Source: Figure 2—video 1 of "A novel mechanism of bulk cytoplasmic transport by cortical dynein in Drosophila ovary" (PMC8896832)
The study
The authors examine how nurse cells supply the growing Drosophila oocyte through cytoplasmic bridges called ring canals, and what the motor dynein and microtubules do in this.

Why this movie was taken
To follow microtubules live in egg chambers with no stated knockdown. Tubulin is tagged with tdMaple3 (tdMaple3-αtub), a photoconvertible protein. A local area is converted with 405 nm light for 10-20 s, so converted tubulin can be followed apart from the rest. Soluble converted tubulin can also be built into new microtubules. Ring canals are labelled with GFP-Pav. Imaging is by spinning disk confocal in dissected egg chambers. The file opens with a title card. A later part has two side-by-side panels with a printed clock in seconds, reading 300 sec at the end; the left carries a faint GFP-Pav label, and the right is probably the converted tubulin (not labelled in the frame seen). A faint orange wedge is overlaid on both. Other parts of the file may show nurse cells separately. Egg chamber stage and frame interval are not stated. Scale bars 20 µm.

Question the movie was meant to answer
How does the photoconverted tubulin signal behave over time in nurse cells and around the ring canal between a nurse cell and the oocyte?

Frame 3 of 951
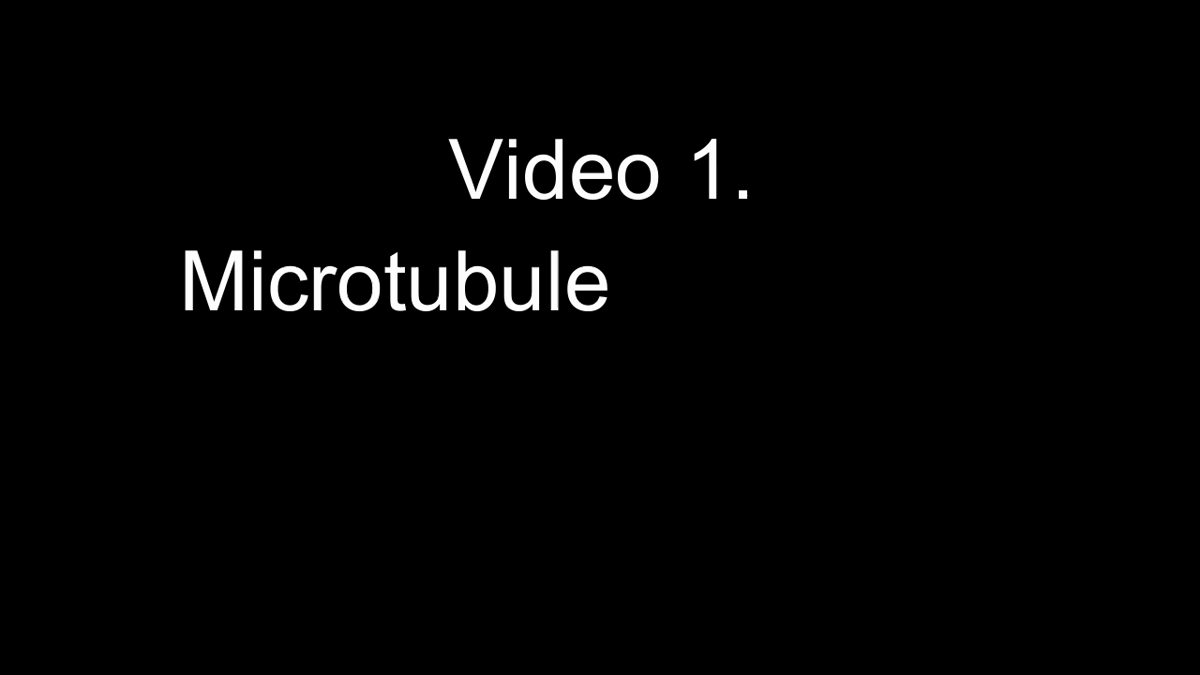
The Drosophila egg chamber is a syncytium: in each one, 15 nurse cells and one oocyte stay joined through ring canals, the stabilised remains of incomplete divisions, all enclosed by follicle cells. From other work, the polyploid nurse cells make most of the mRNA, protein and organelles that the nearly transcriptionally silent oocyte needs. Microtubules run through the cells and the canals, and dynein, a minus-end-directed motor, is needed to bring cargo into the oocyte. Dynein could carry cargo along fixed tracks, or, if anchored at the cortex, slide the microtubules themselves; bulk cytoplasmic flow could also move material.

Converting a patch of tdMaple3-αtub gives one group of tubulin a history that can be followed. If whole filaments travel, converted microtubules should leave the patch as intact, moving lengths; if they are only turning over, the patch should fade while soluble converted tubulin spreads and reappears in new polymer. GFP-Pav, the kinesin-6 Pavarotti, marks the ring canals, so any signal crossing from nurse cell to oocyte can be placed.

No cells are in view yet: this frame is only the title card, its partial text naming microtubules, so it says nothing about the state of the tubulin or the canals.

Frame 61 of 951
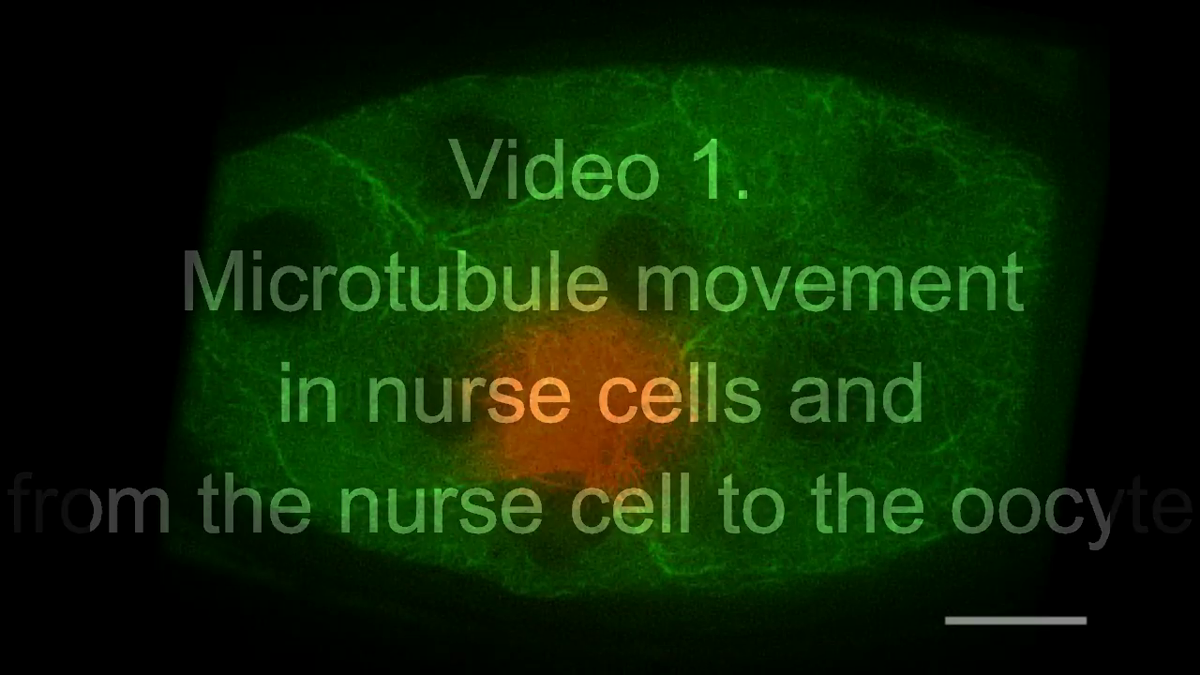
The nurse cells hold a dense microtubule network through their whole cytoplasm, and one block of it has now been given a separate identity. Unconverted tdMaple3-αtub shows fine, criss-crossing filaments, with brighter strands in places that probably follow nurse cell borders, where microtubules lie along the cortex. The large round voids are probably the polyploid nuclei, which exclude tubulin.

Converted tubulin fills a patch roughly 30 µm across, close to more than one of these nuclei, so it probably spans the meeting point of several nurse cells instead of lying inside one. It is a haze with fine fibres at its margin, fitting a mix of soluble dimers and labelled polymer. The haze matters: free converted dimers can diffuse and be built into new microtubules, so signal appearing outside the patch will show transport only if intact filaments can be seen moving.

The brightening is the title fading into the image, not tubulin assembling, so no movement can be read yet. No oocyte or ring canal can be identified here.

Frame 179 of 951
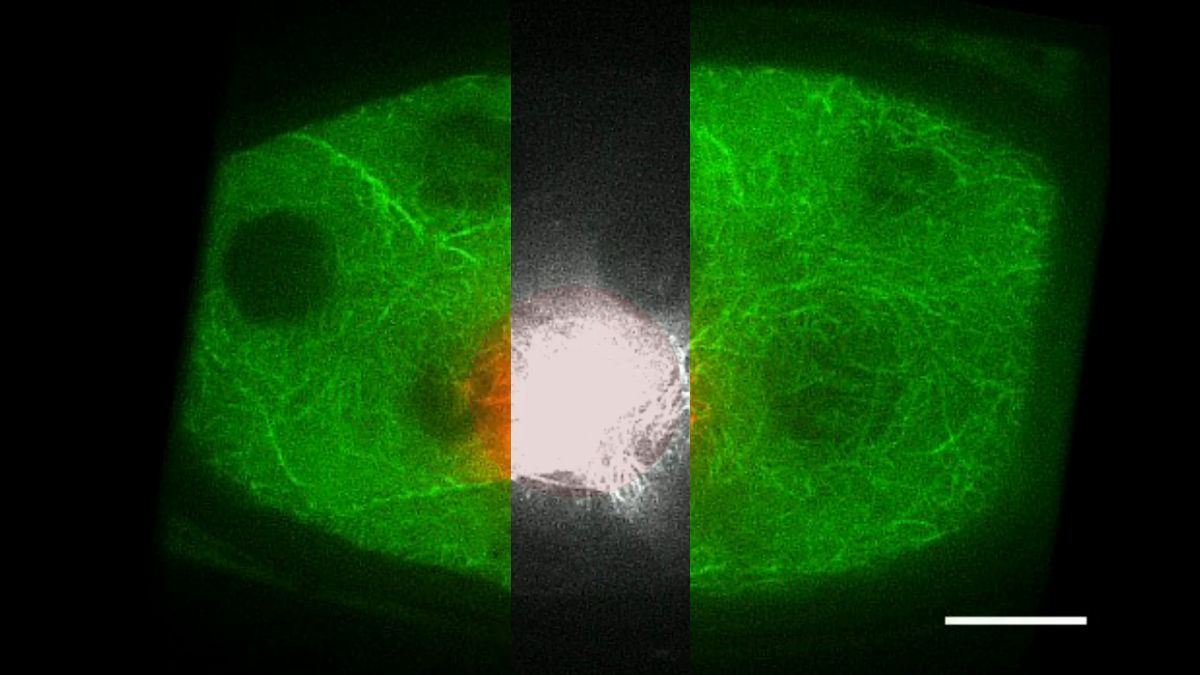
The nurse cell network is being shown as a still, so no microtubule has visibly moved yet; the unconverted filaments keep the same arrangement throughout. The movie is now stripping away the unconverted tubulin, and the converted pool alone shows where its history begins: a zone about 30 µm across, marked by the overlaid circle, in which tubulin is so bright that single filaments are lost.

At the rim the converted signal resolves into hair-like microtubules, and some already reach past the marked zone on the side away from the dark nuclei, against a faint haze. Filaments could have slid out during or just after the 10-20 s exposure, but scattered 405 nm light could have converted tubulin beyond the rim, or freed dimers could have diffused and been built into nearby polymer. A single time point cannot separate these. Converted filaments that keep their shape while shifting outward would favour transport, whereas regrowth should lengthen them at their ends.

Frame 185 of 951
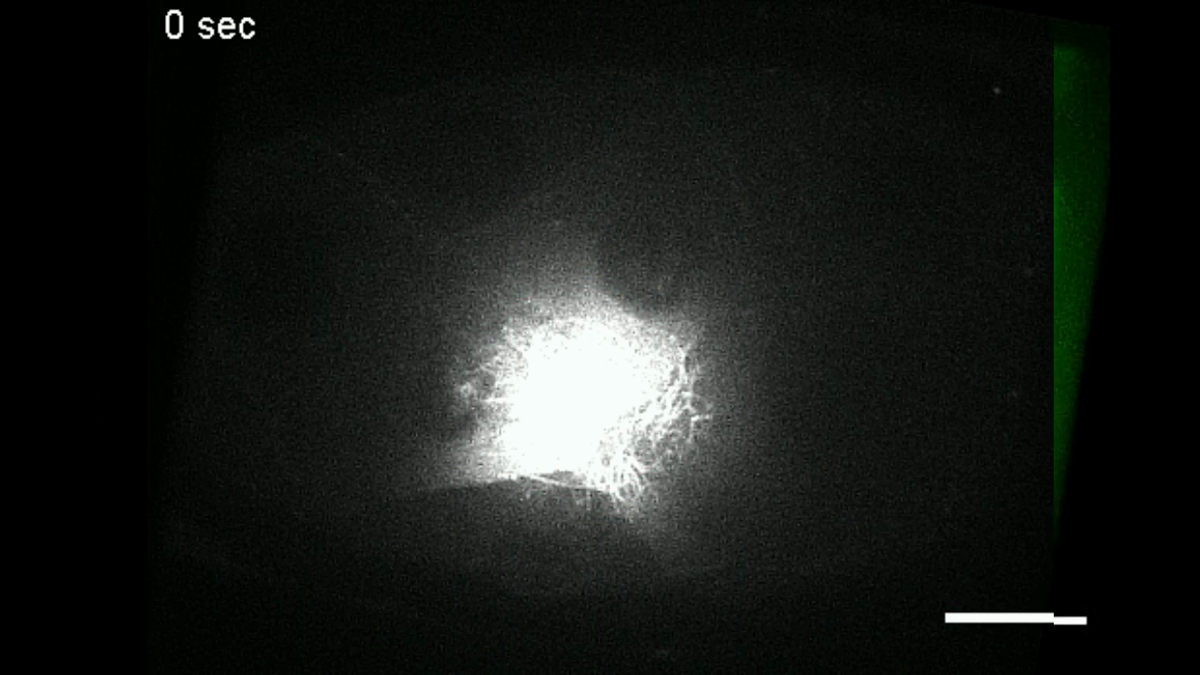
At 0 s the converted tubulin has only its starting distribution. The pattern holds steady as the last unconverted signal is wiped away, so no microtubule has yet been seen to move. With the whole converted pool exposed, curved filaments fringe much of the patch, including the side next to a dark, probably nuclear void, so the fringe is not confined to the side away from nuclei as I suggested earlier.

The surrounding haze is probably soluble converted dimers plus out-of-focus light. It fades gradually on some sides but stops sharply along the lower edge, where the unconverted network had a bright strand. That edge is probably a nurse cell border, with the membrane holding back dimers that would otherwise diffuse across.

A very faint strand far from the patch matches a strand in the unconverted network, so it is probably background conversion or channel leakage. Later arrivals must exceed that baseline.

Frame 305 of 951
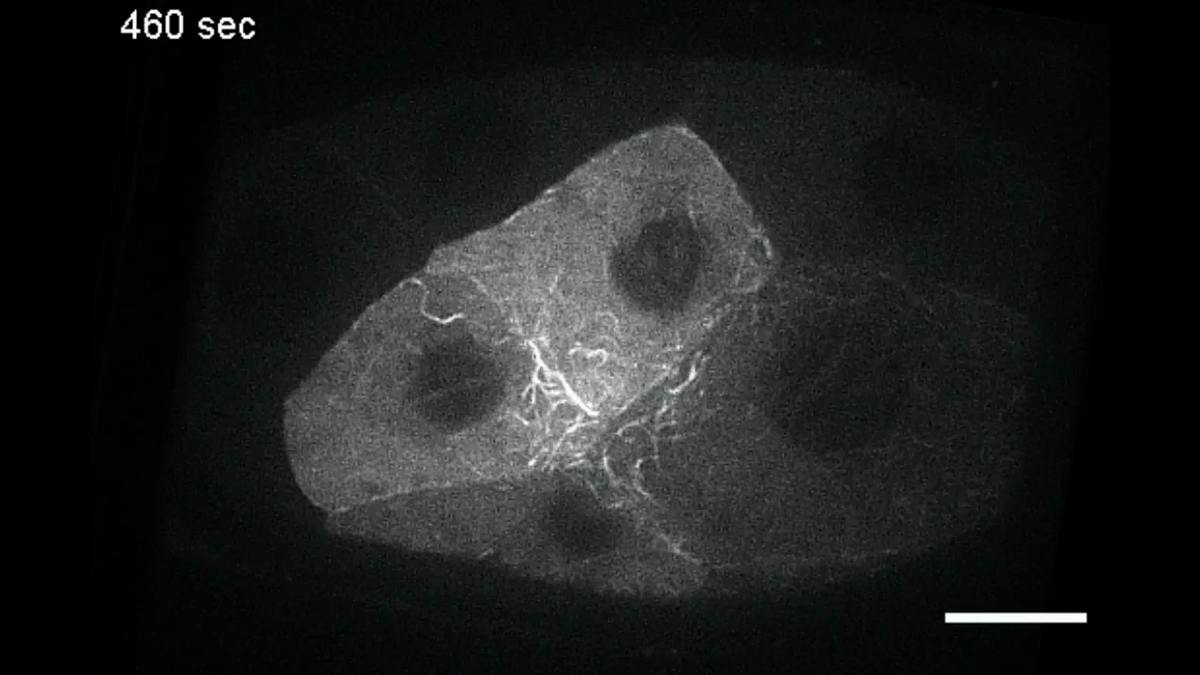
The converted tubulin is separating into two pools: free dimers that spread through the cytoplasm, and intact microtubules that travel. By 60 s the haze already outlines two neighbouring nurse cells, and by 460 s it is nearly even within and between them, fast enough to fit diffusion. It steps down sharply at the membranes of two other neighbours, which stay dimmer.

The nest of filaments at the core is largely rearranged within about 100 s, and single bright pieces can be followed outside it. In the lower cell a rod about 5 µm long, visible by 20 s, drifts some 3 µm away from the patch and bends by 140 s. In the upper cell's far corner a bright hook appears at 130 s and can be recognised to about 360 s, its tip curling and straightening near the membrane. In the large dim neighbour a 3 µm rod shows up at 170 s some 25 µm beyond the patch, shifts about 1.5 µm in 10 s, then leaves view. A wavy filament in the left cell changes its bends from about 380 s onward.

These pieces move or bend as bright units, where regrowth from diluted dimers should lengthen dimly at the ends, so they show transport of existing microtubules. The hook and the distant rod turn up abruptly, probably from another focal plane, so their routes are not seen. Bleaching and turnover also thin the core. The frames do not show what moves them; dynein, another motor or flow could.

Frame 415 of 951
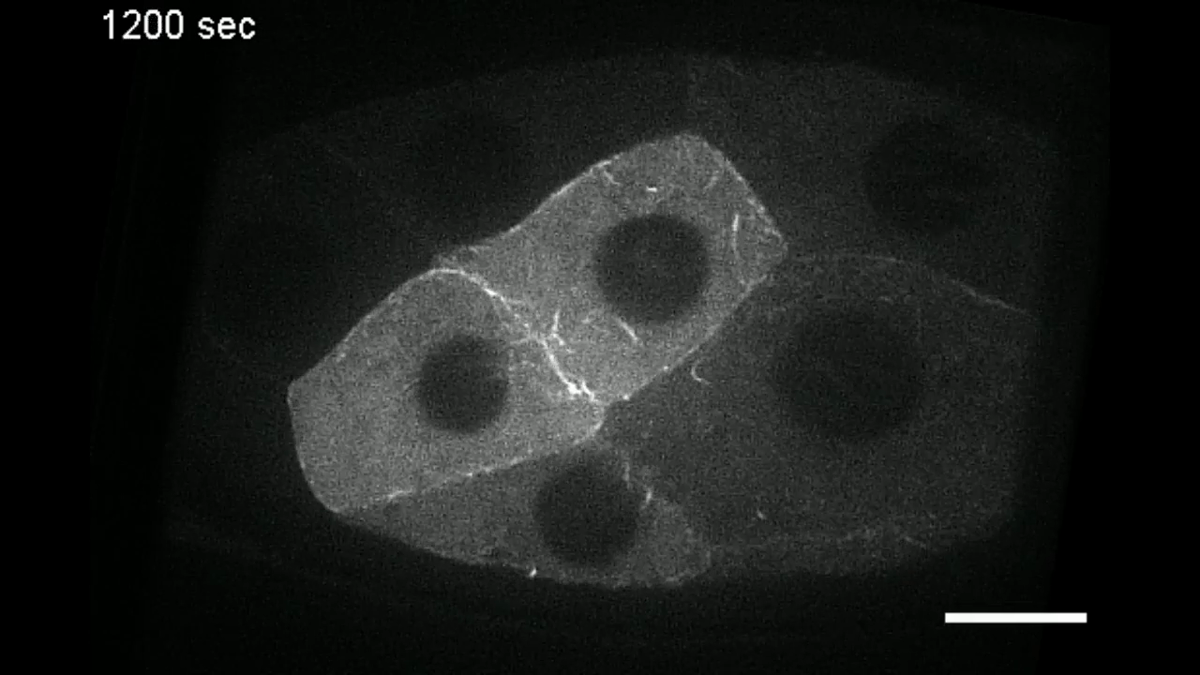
The nurse cells are losing the concentrated nest of old microtubules while bright, curved segments persist as separate pieces, many away from the starting zone. The tangle where the cells meet thins between about 580 and 1080 s, leaving mainly filaments along the border between the two brightest cells. The wavy filament in the left cell stays recognisable from 460 to about 580 s, folding into a hairpin and then shortening from view. Hooked or bent segments a few micrometres long keep changing shape near the far corner of the upper cell and beside its nucleus, and others scatter through the dimmer neighbour. Their brightness against diluted dimers favours moving, long-lived polymer over regrowth; cortical motors or flow could be bending and carrying them.

The nuclei look larger and sharper, so the focal plane has probably shifted, which may explain part of the thinning and the clearer border.

The haze stays uneven between cells after 20 minutes. The bright pair is level and the lower cell has stopped gaining, while the large dim neighbour is still brightening slowly. Dimers therefore mix quickly within a cell but exchange only slowly, if at all, between some neighbours, and fine cortical strands probably include their reincorporation.

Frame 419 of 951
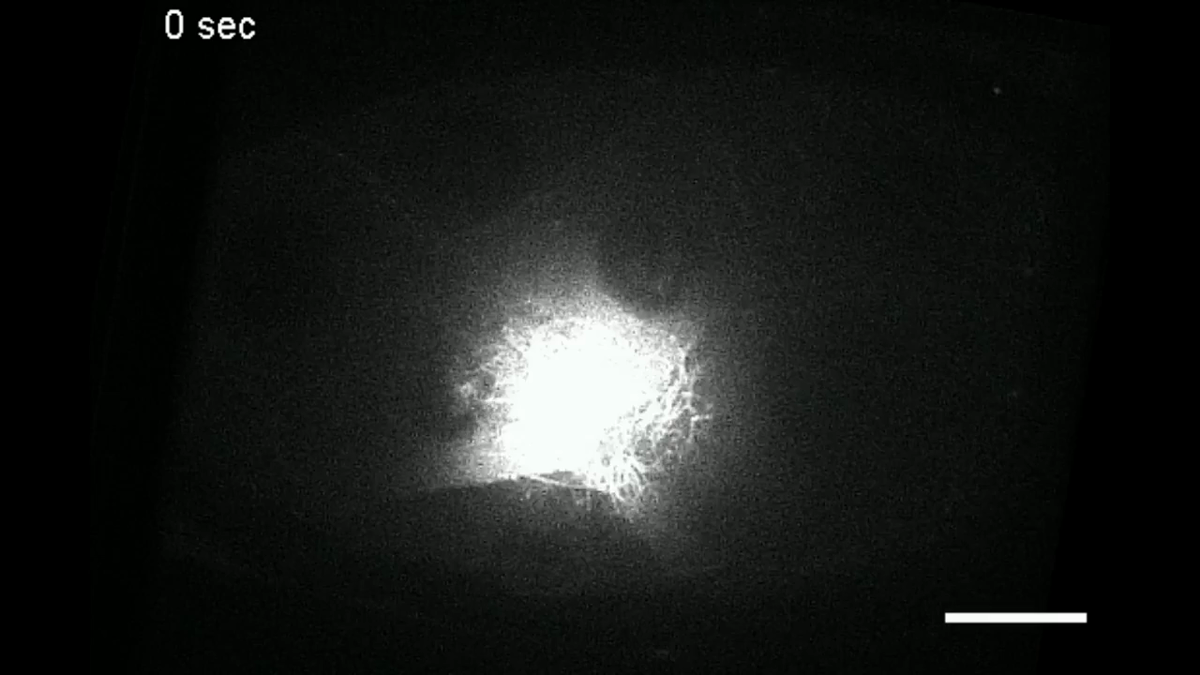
The nurse cells have not regathered their tubulin: the clock is back at 0 s and the movie is replaying the same egg chamber, so this reset is not a biological event. The repeat does allow start and end to be compared directly. The converted patch sits where several nurse cells meet, nearly touching the nuclei of the two that later became brightest. This supports the reading that exposure straddled cells.

Its fibrous rim also appears to extend into the two dimmer neighbours. Converted filaments found there later may therefore have started inside those cells, without crossing a membrane or ring canal. Those cells' lower haze could simply reflect fewer converted dimers diluted into their own cytoplasm, with slow exchange between cells preserving the difference. By contrast, the bright segments at the far corner of the upper cell at 1200 s lie well beyond this rim, still favouring microtubule transport within a cell, although the probable focal shift limits exact matching.

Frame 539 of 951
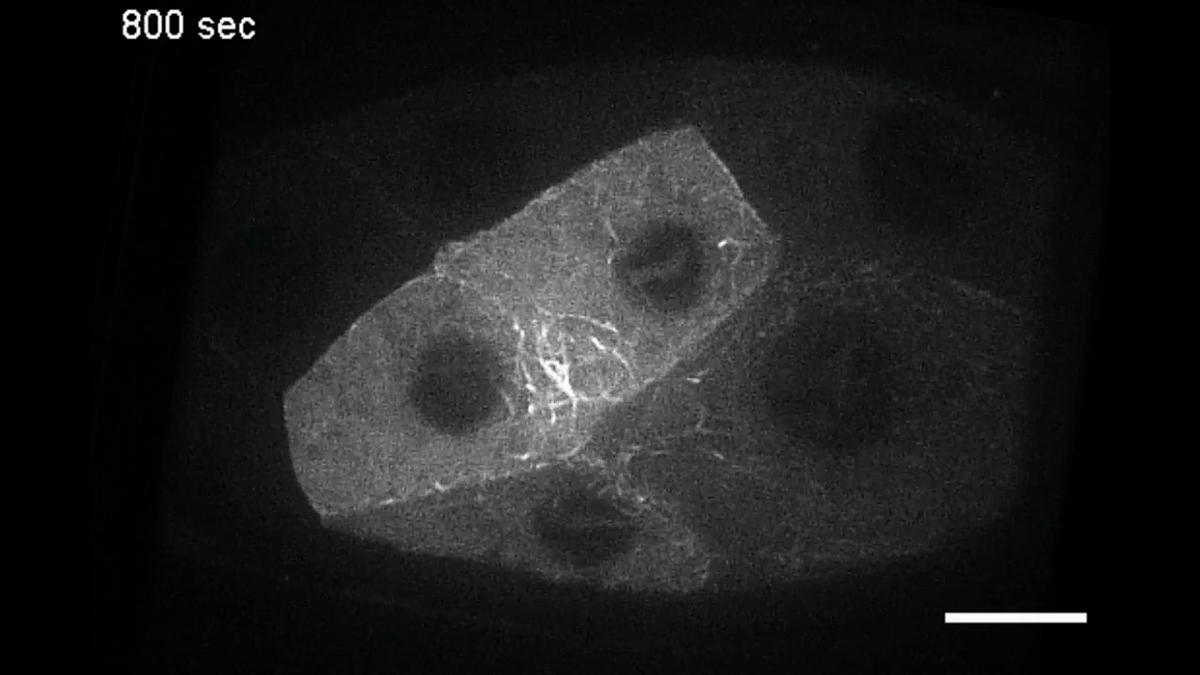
The replayed sequence shows the nurse cells' long-lived microtubules being reshaped and redistributed while the converted dimers even out. A bright hook lies near the far corner of the upper cell by 130 s, roughly 10 µm beyond the starting rim. Only a faint arc is there at 120 s and no filament is seen crossing the gap, so it probably rose into view from another plane and gives no travel speed; once visible it curls and slides for about four minutes. In the left cell, a wavy filament near the shared border at 400 s folds into a hairpin by 530 s and is down to short pieces by 670 s. Nearly every step from 380 to 580 s shows the same filament buckling, which needs a force along it, such as a motor pushing it or flow dragging it; the final shortening could be movement out of focus.

At 130 s the left cell's haze is dimmer than the upper cell's; by about 460 s they match and stay level, while the other neighbours stay darker. Dimers therefore probably pass between this pair, perhaps through an open ring canal, although the focal shift could contribute. The central nest shrinks to fewer, shorter bright segments, consistent with departure plus turnover.

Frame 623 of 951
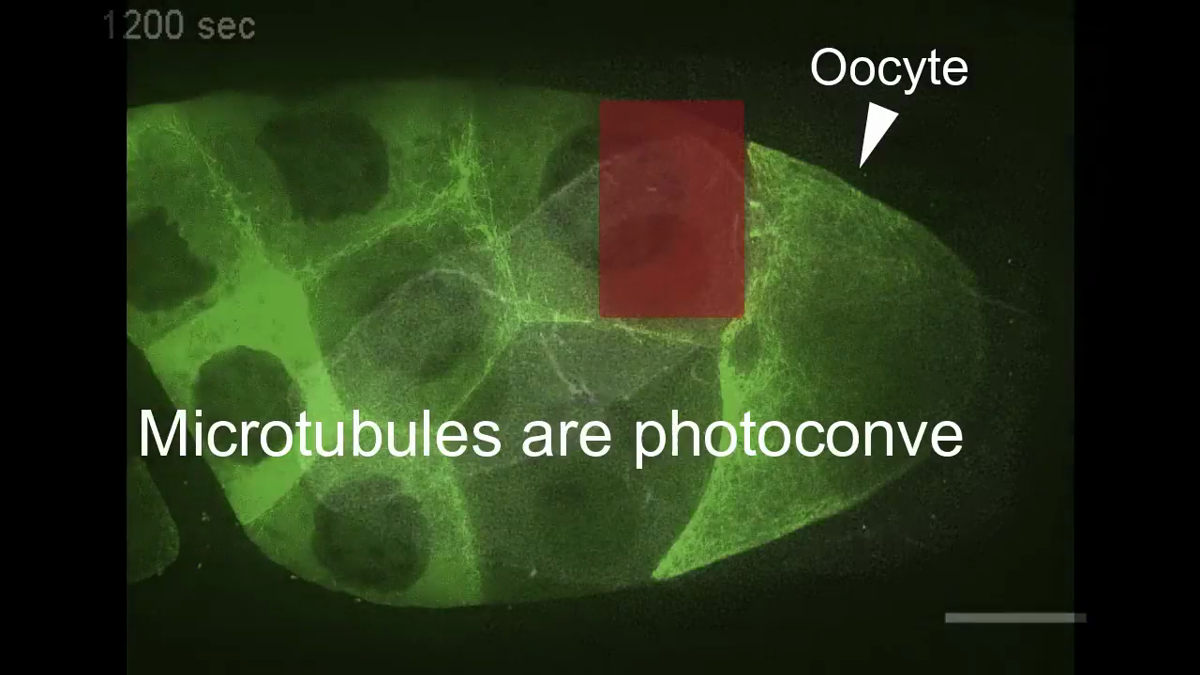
Up to 1200 s, the first egg chamber's nurse cells keep working on a shrinking set of long-lived microtubules. Beside the upper cell's nucleus a bright filament is hooked at 950 s, straight from 970 to 1050 s, hooked again at 1080-1110 s and drawn out once more from 1130 s. If it is one filament, as its fixed position suggests, it is held at one end and repeatedly buckled and released, as a motor-driven microtubule would be. A curved filament beside the dimmer neighbour's nucleus at 890 s is gone by 990 s, through movement or loss from the focal plane. The bright pair's haze stays matched and the neighbours stay darker, so tubulin exchange is still unequal between cells.

The view then dissolves to another egg chamber, not a later state of the first. Its oocyte has denser microtubules near the anterior and lateral cortex than toward the posterior, a gradient known from mid-oogenesis. The box marks conversion in a nurse cell touching the oocyte, so converted filaments seen inside the oocyte could test transfer between cells, provided scattered conversion is excluded. No ring canal is clearly resolved yet.

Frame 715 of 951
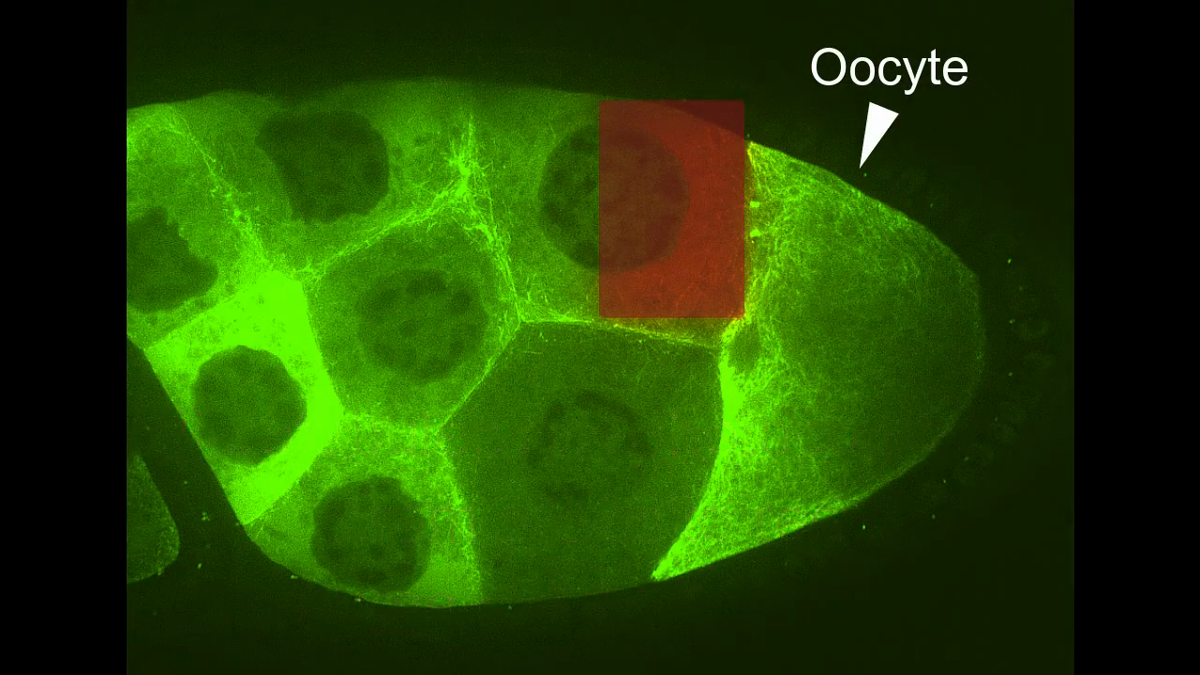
The nurse cells and oocyte do not visibly move or change here: one image is held while the caption clears, setting the baseline before conversion is tracked.

Tubulin is strikingly unequal between sister cells. One nurse cell away from the oocyte is filled with smooth, intense signal, while a large neighbour touching the oocyte stays dim, with sharp steps at their borders. Shared ring canals therefore do not level tubulin across the syncytium, supporting the limited exchange inferred in the first chamber, although unequal expression could also contribute. Fine microtubules gather along several nurse cell borders, where cortical motors could act on them.

The marked zone covers part of one nucleus and the cytoplasm up to the oocyte. Two small bright spots lie on that border, possibly the GFP-Pav rim of a ring canal cut edge-on. If so, converted filaments would start close to a passage into the oocyte, so scattered conversion just across the border must be excluded.

